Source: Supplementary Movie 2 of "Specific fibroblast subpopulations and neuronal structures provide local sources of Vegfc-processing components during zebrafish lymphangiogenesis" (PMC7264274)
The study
The authors make zebrafish mutants for the secreted proteases Adamts3 and Adamts14, alone and combined, and ask what these enzymes do in the development of the trunk veins and lymphatic vessels. They also study where the growth factor Vegfc and the proteins that may process it are made.

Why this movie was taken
It is live overnight imaging of one adamts3; adamts14 double mutant embryo, starting at 32 hours post fertilization (hpf). Supplementary Movie 1 is the wild-type counterpart. The reporter flt4:mCitrine (green) labels venous and lymphatic endothelial cells; no other marker is shown. The region is the trunk, which contains the dorsal aorta, the posterior cardinal vein and the intersegmental vessels. Live embryos were embedded in agarose with tricaine and imaged by confocal microscopy. Single panel, 31 frames. No clock or scale bar is visible in the frames seen; the frame interval, end time and scale are not stated.

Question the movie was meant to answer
How do the labelled endothelial cells of the trunk, in particular those of the posterior cardinal vein, behave overnight in an embryo lacking both proteases?

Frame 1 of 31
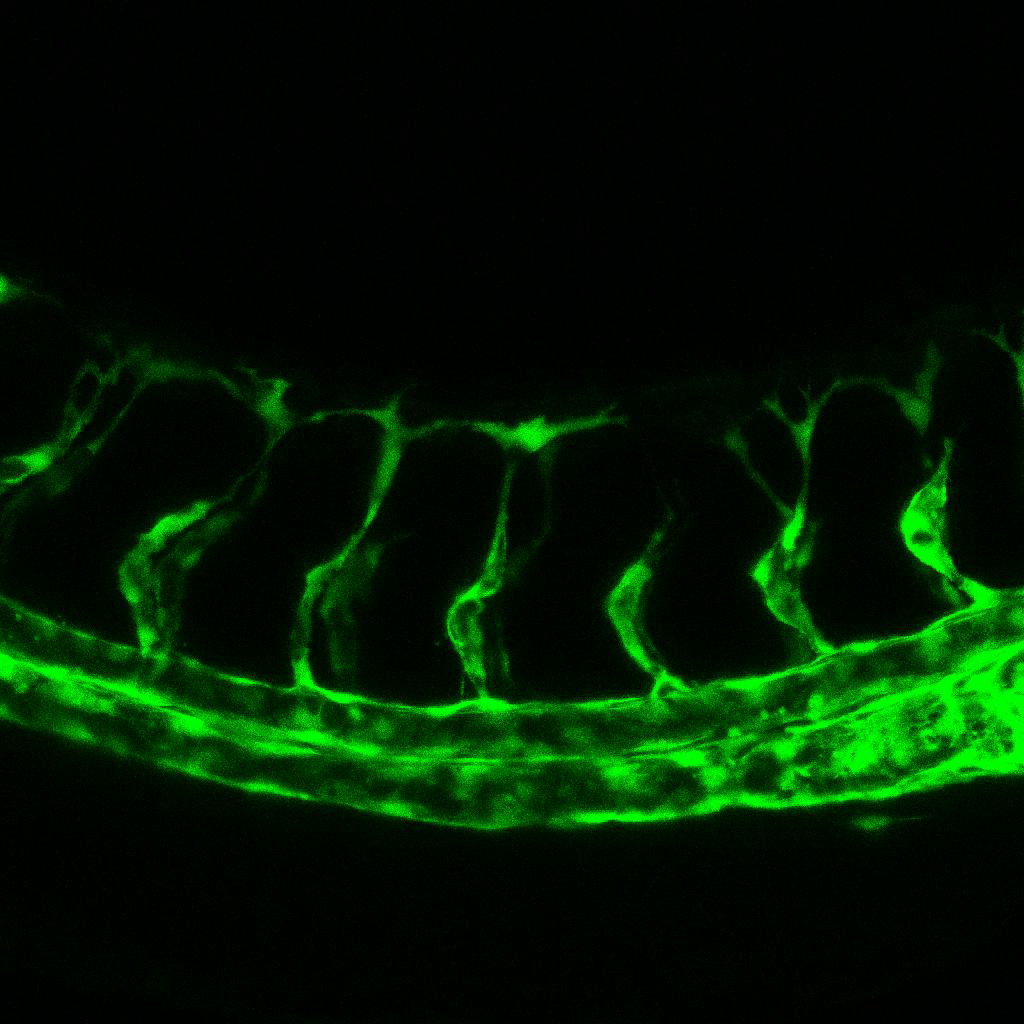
The trunk's two axial vessels are in place and its primary intersegmental vessels are still knitting together, while venous sprouting has not clearly begun. The flt4:mCitrine reporter marks endothelium strongly in the posterior cardinal vein, the ventral tube, and more weakly in the dorsal aorta just above it, probably as residual or low-level expression. Intersegmental vessels rise from the aorta's dorsal wall, some paired because left and right sides overlap. Their tips branch and join into the dorsal longitudinal anastomotic vessel, which still has a gap. Toward the probable tail end, the vein becomes a bright meshwork, likely the start of the caudal plexus.

In wild-type embryos, from about this age, Vegfc activates Flt4 on vein cells, which sprout dorsally. Some sprouts connect to intersegmental vessels, turning them into veins; others reach the horizontal myoseptum as lymphatic precursors. Vegfc is secreted as a precursor, and in mammals ADAMTS3, helped by CCBE1, cleaves it into an active form. This double mutant tests whether Adamts3 and Adamts14 together are needed for venous sprouting.

Aortic sprouting has clearly occurred without them, as expected of a largely Vegfa-driven process. No unambiguous sprout leaves the vein yet, but at 32 hpf that could simply be timing.

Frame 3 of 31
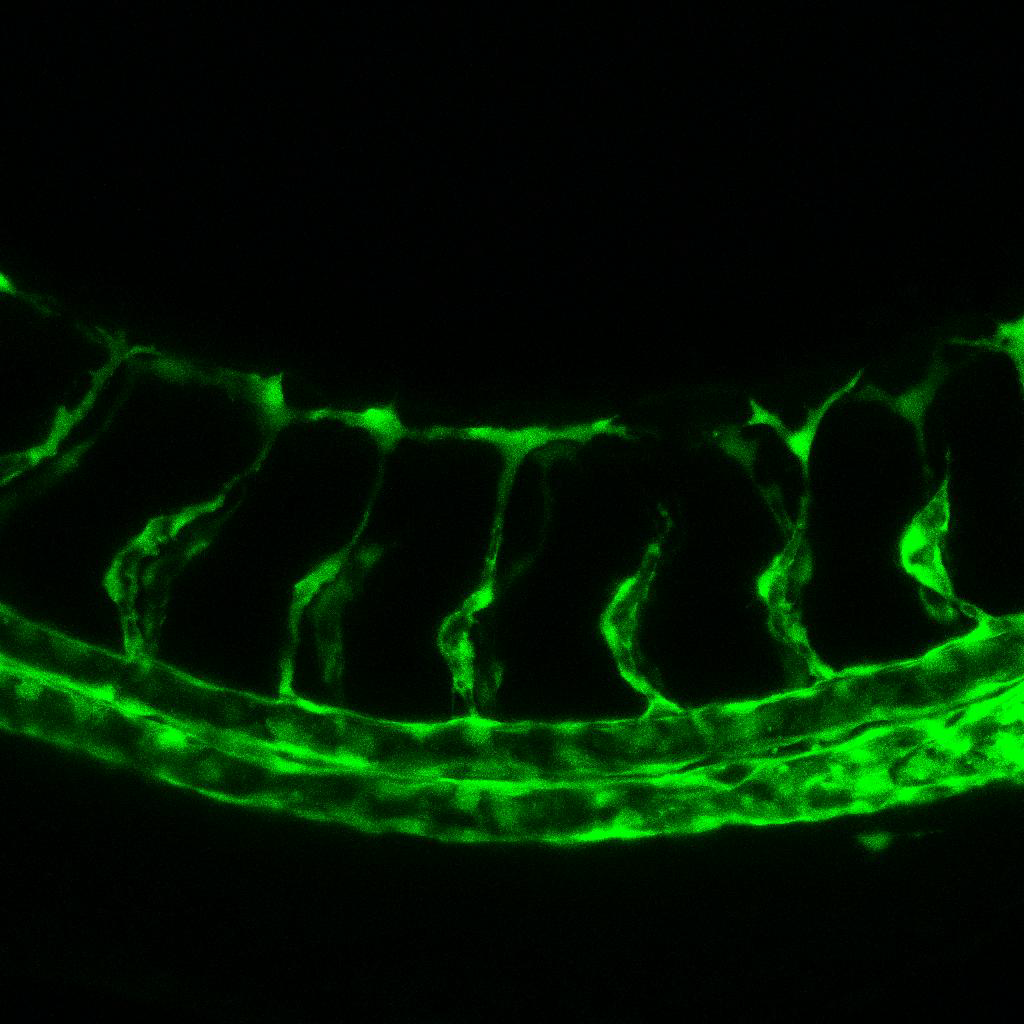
The aortic sprouts are still building the dorsal anastomotic vessel, while the vein shows no clear sprout. At the dorsal roofline the tip cells keep reshaping: one toward the tail has swapped its short, branched filopodia for a longer process reaching toward its tailward neighbour, and labelled cytoplasm has gathered into compact nodes at several junctions. One stalk below such a node has thinned, probably because its cell body moved dorsally. The gap in the anastomosis remains open. Lower intersegmental segments show more outlined dark spaces, which could be early lumens or just a shifted focal plane.

In the vein, the tailward meshwork has rearranged, with dark spaces and slender strands now visible along its upper edge, below the aorta. These probably reflect plexus remodelling; none extends dorsally past the aorta, so I would not call them venous sprouts. Motile endothelium elsewhere argues against a general failure of migration, but it remains too early to separate a venous defect from timing.

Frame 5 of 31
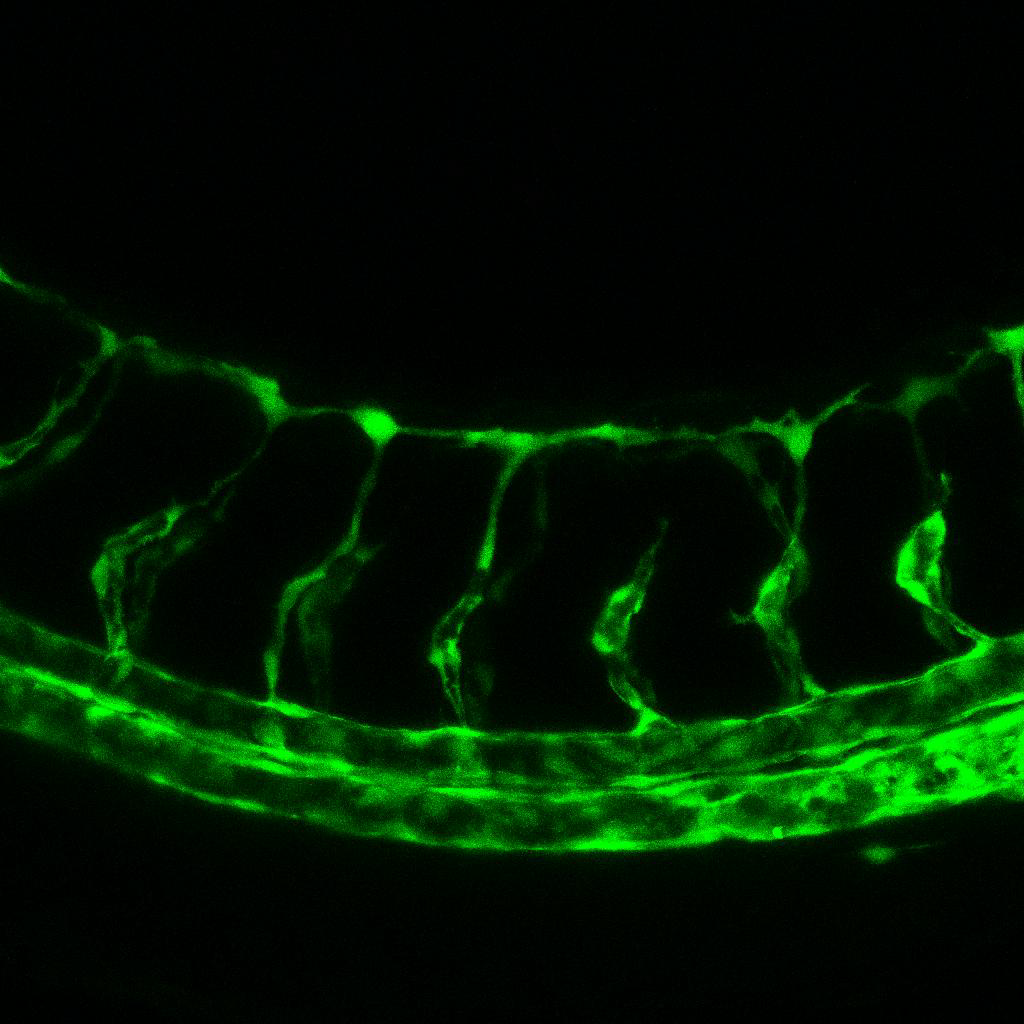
The gap in the dorsal anastomotic vessel has now been bridged. Tip cells from the intersegmental vessels on either side first met through a faint thread, which then became a continuous labelled strand. It passes over the mid-field vessel between them, whose tip still ends well below and bears fine processes, so this vessel has yet to join. The bridging fits filopodial contact followed by cytoplasm spreading and, probably, junction formation; the reporter cannot show whether a lumen or flow has followed. Two stalks headward of the bridge have thickened or brightened, one of which was a thin thread before, perhaps as cells or cytoplasm redistribute along them.

An intersegmental vessel tailward of the bridge has put out a short, forked side process at mid-height. It comes from the vessel itself, so it is exploratory endothelial behaviour rather than venous sprouting.

The vein's tailward meshwork keeps remodelling, but no clear sprout rises from it. Faint bands cross the aorta beneath two intersegmental roots; they are probably cells of the aortic wall, though early venous cells cannot be excluded. Dorsal vessel assembly thus proceeds without either protease, while the venous question stays open.

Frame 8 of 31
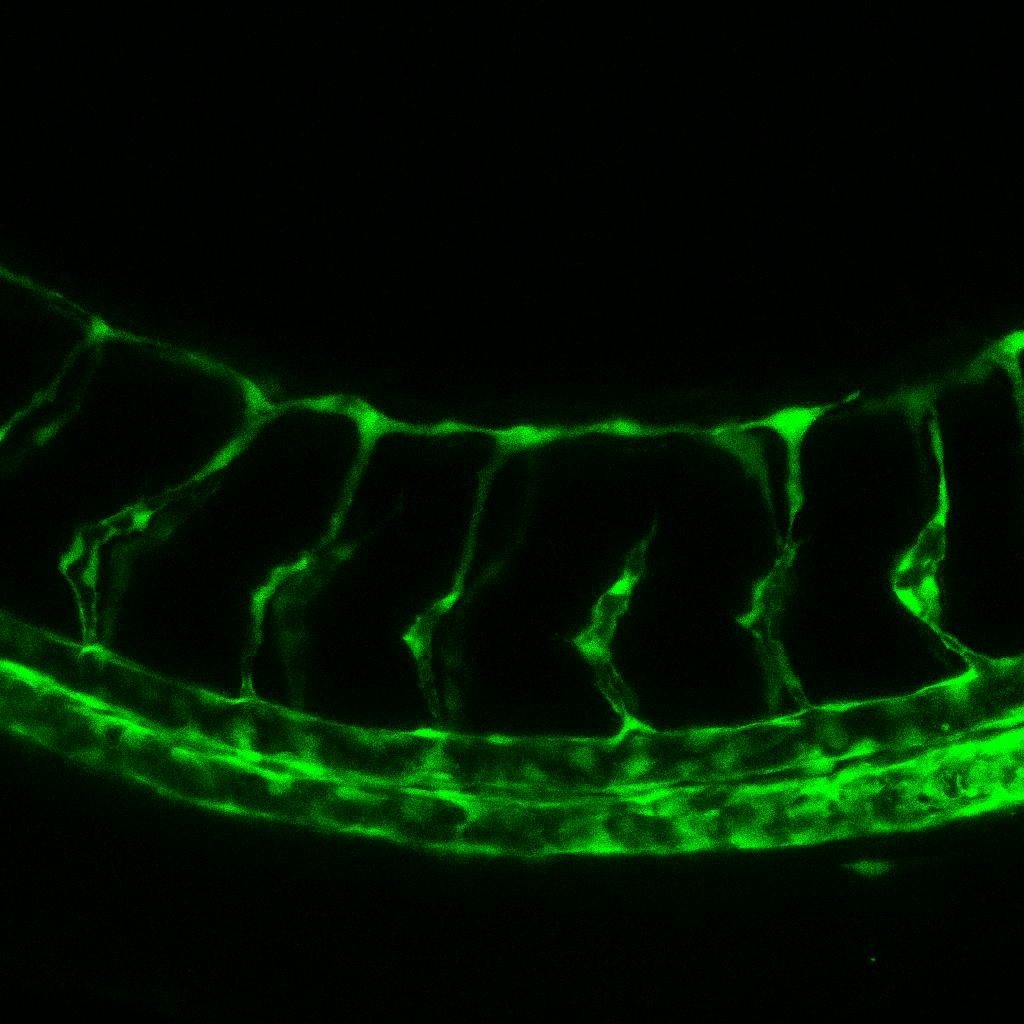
The dorsal network is consolidating, while the vein still sends no clear sprout past the aorta. The new bridge between tip cells has broadened, and a compact node on the second vessel from the head end has spread into a smooth triangular junction, as exploratory tip cells probably settle into a stable vessel. Two stalks farther headward have thickened from thin threads, whereas the stalk beside the bridge keeps its width and loses its bright cell body, so cytoplasm is being redistributed rather than simply added. The tailmost intersegmental vessel, whose upper end was a short spike beside a faint thread, now has a continuous labelled process reaching the roofline.

The forked side process at mid-height has mostly withdrawn to a blunt point, supporting its reading as a transient probe; the mid-field vessel starts a smaller one at its bend.

Bands beneath the intersegmental roots persist without advancing dorsally, favouring aortic wall cells. Tailward, labelled patches have strengthened along the aorta–vein boundary; they could be early venous cells or vessel wall at a shifted focal plane. In the wild-type counterpart movie, by this frame, bright vein cells already span the aorta beneath several intersegmental vessels. If the frame intervals match, venous sprouting here is already late.

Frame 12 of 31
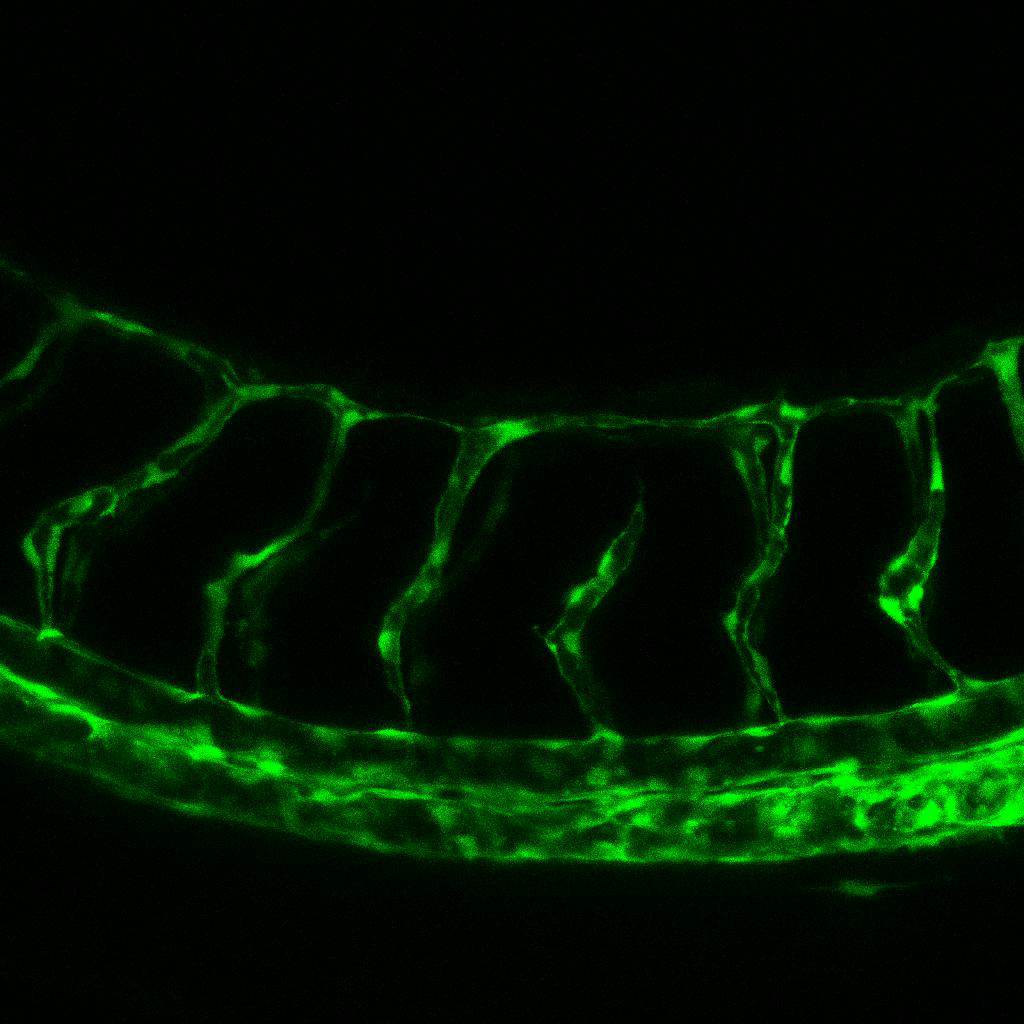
The intersegmental vessels now appear to be opening into tubes, while the vein still sends no clear sprout past the aorta. Several stalks that were thin or solid strands now show paired walls around a dark core; one near the middle of the field has widened along most of its length and flares at the roofline, and the second vessel from the head end has a domed, hollow base. The compact node on the vessel next to the tailmost one has spread into hollow outlines. This fits cells rearranging around a lumen, though cytoplasmic labelling cannot show flow. The tailmost vessel is joined to its headward neighbour by a thin roofline strand.

The mid-field vessel, still short of the roofline, extends a slender spike from its bend, near where lymphatic precursors would normally gather, but no vein-derived cell meets it. The fainter, probably far-side partner of the second vessel breaks into beads along its lower part, perhaps an unstable aortic connection.

Most faint bands over the aorta fade or shift without moving dorsally. A labelled knob on the tailward aorta–vein boundary persists without lengthening. Bright patches along the vein's dorsal wall headward are not evidence of cells poised to leave, since that wall has been the brighter one from the start. The continuing absence of sprouts suggests a venous defect.

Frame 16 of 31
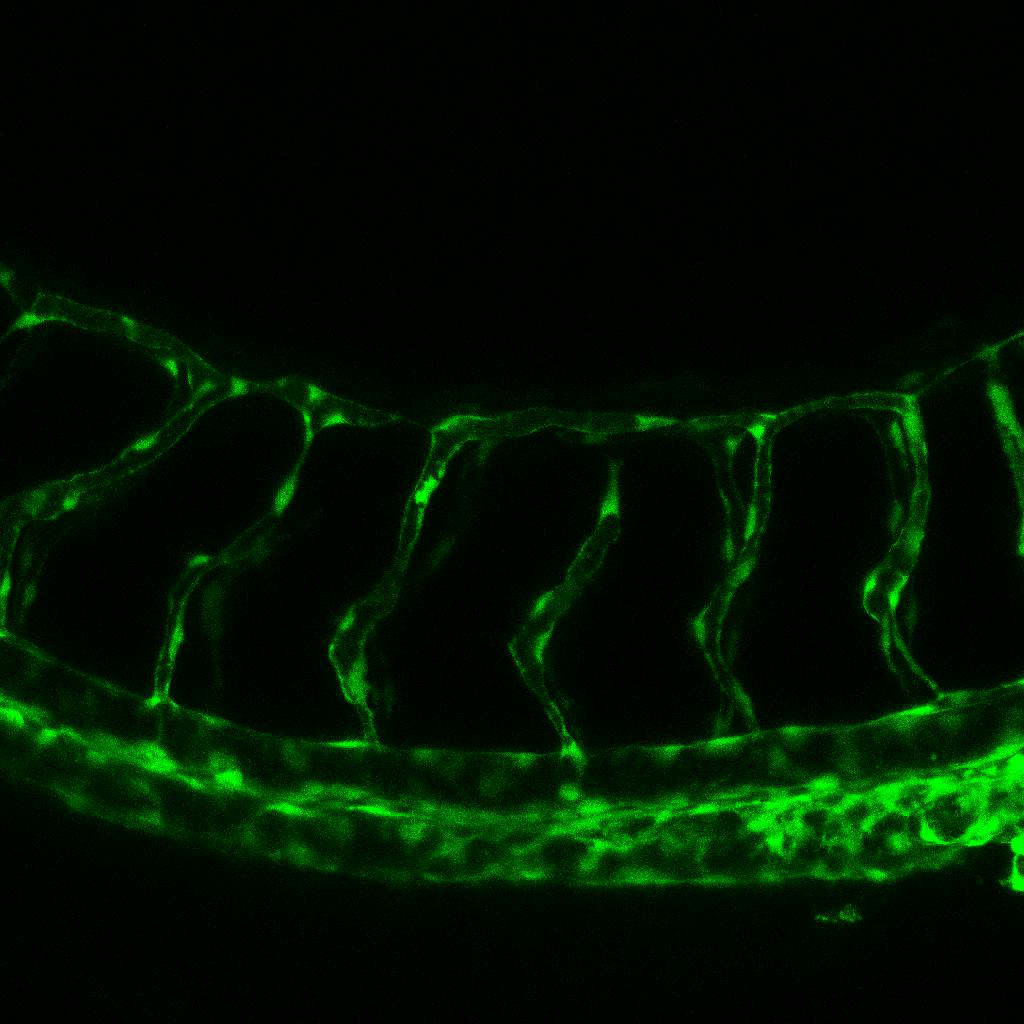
The intersegmental vessels and dorsal roofline continue to hollow out, and the first candidate contacts between vein and intersegmental roots appear. In the second vessel from the head end, a dark core confined to the base extends dorsally while its wall thins and a labelled cell body shifts up the stalk, as expected if a lumen opens from the aorta; the base then begins to narrow. Much of the roofline now shows paired walls too.

Beneath that root, a thin strand has emerged across the aorta, reaching a bright patch on the vein's dorsal wall. Under the mid-field root, a diffuse band has resolved into a short limb hanging from the root and, below it, a separate rounded knob near the vein. This weakens my earlier preference for wall cells: either could be a slender venous process, but a cell edge on the aorta or a process descending from the root is also possible. Neither has carried a cell body dorsally, so I see no definite venous sprout, and the bright dorsal venous patches have barely advanced.

An isolated spindle-shaped labelled cell ventral to the vein has rounded up and is breaking into pieces, probably dying; its identity is unknown.

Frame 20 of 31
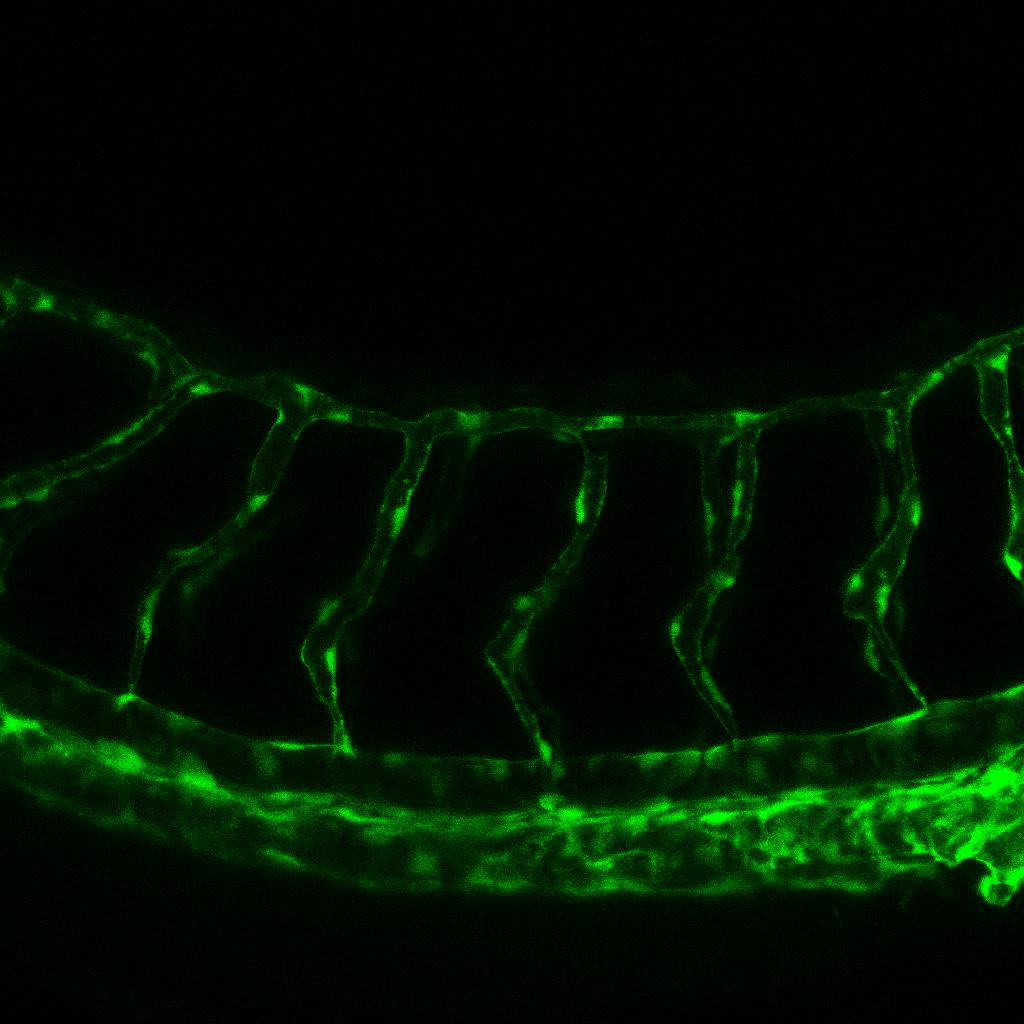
The mid-field intersegmental vessel is connecting to the dorsal roofline at last, while the vein still sends out no definite sprout. Its tip reaches the roofline by a thin process that appears, breaks and re-forms, while a lumen swells behind it. By now it has a broad, hollow-looking upper end, but a narrow bridge still makes the join, so its lumen has outrun its junction; flow cannot be seen. In the second vessel from the head end, the thin top stalk opens into a broad hollow funnel while its base slims further, so opening is not simply spreading up from the aorta as I suggested. The tailward roofline strand has also thickened.

The strand beneath that second vessel has disappeared without carrying a cell dorsally, and the lower part of its far-side partner has broken up and faded. Regression at the aortic end is one reading, though sinking out of depth is another.

The mid-field knob persists at the aorta–vein boundary but has not climbed. The tailward venous meshwork keeps reshaping within its own bounds. By this frame in the wild-type movie, vein-derived cells have joined several intersegmental vessels and strung out along the horizontal myoseptum; here the spaces between vessels at that level are empty, pointing to a selective failure of venous sprouting.

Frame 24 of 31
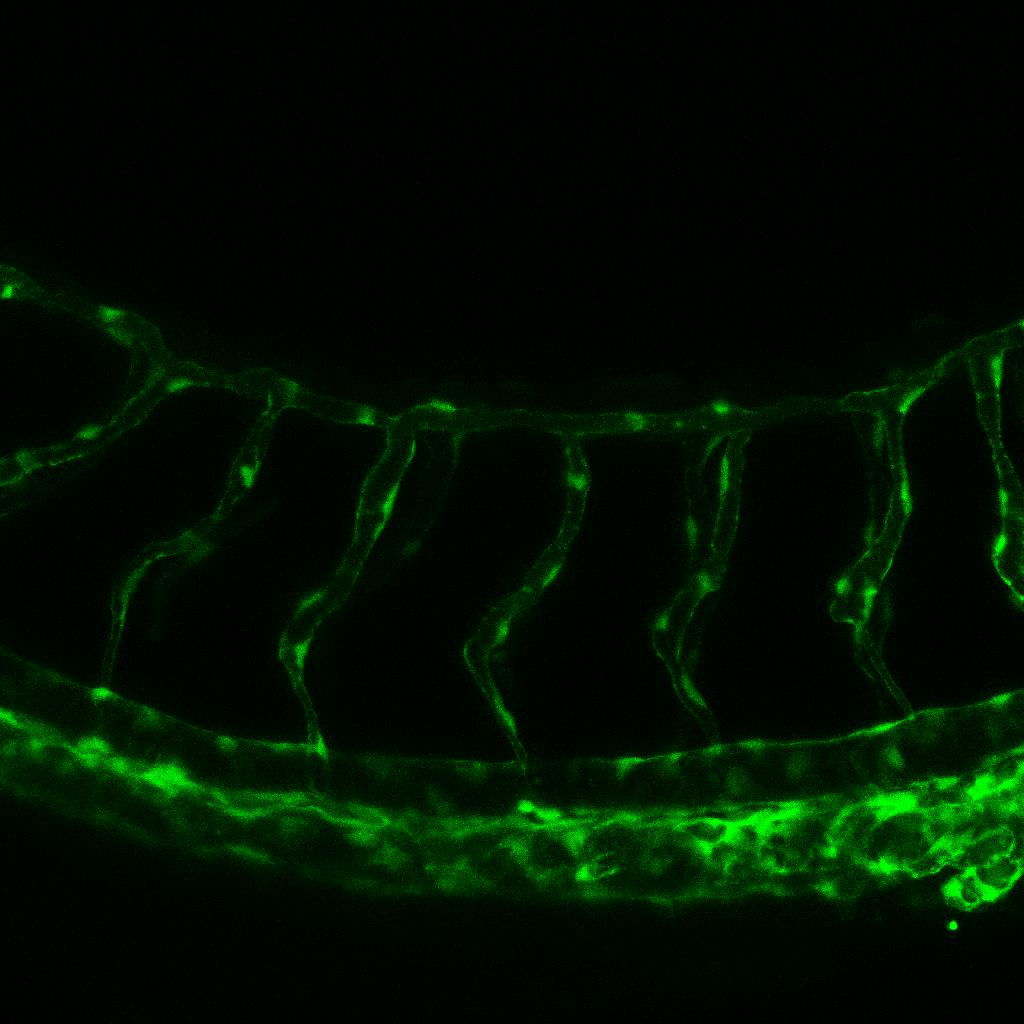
The mid-field contact between vein and intersegmental root strengthens and then breaks. At frames 21–22 a labelled limb hanging below the root meets a process rising from the knob on the vein's dorsal wall, forming a continuous link across the aorta. It then shrinks to a stub on the knob, leaving a gap with a few small specks, as expected of retraction or of a fragmenting cell. No cell climbs it, so this is at most a failed venous contact. The vessel above, meanwhile, opens a wide neck into the roofline and completes its dorsal connection.

The vein's dense tailward meshwork progressively opens into larger, rounded spaces ringed by labelled endothelium. This probably reflects channels enlarging and merging as cells rearrange around them, although a shifting focal plane could contribute and flow is not visible. A band over the aorta beneath a tailward root contracts to a rounded patch without advancing, again favouring an aortic wall cell.

The intersegmental vessels keep adjusting their calibre: the tailward vessel with the swollen middle changes from a thin basal strand to paired walls, while the second vessel's broad upper funnel narrows again. Wild-type cells form a nearly continuous string along the horizontal myoseptum by this frame; none are present here.

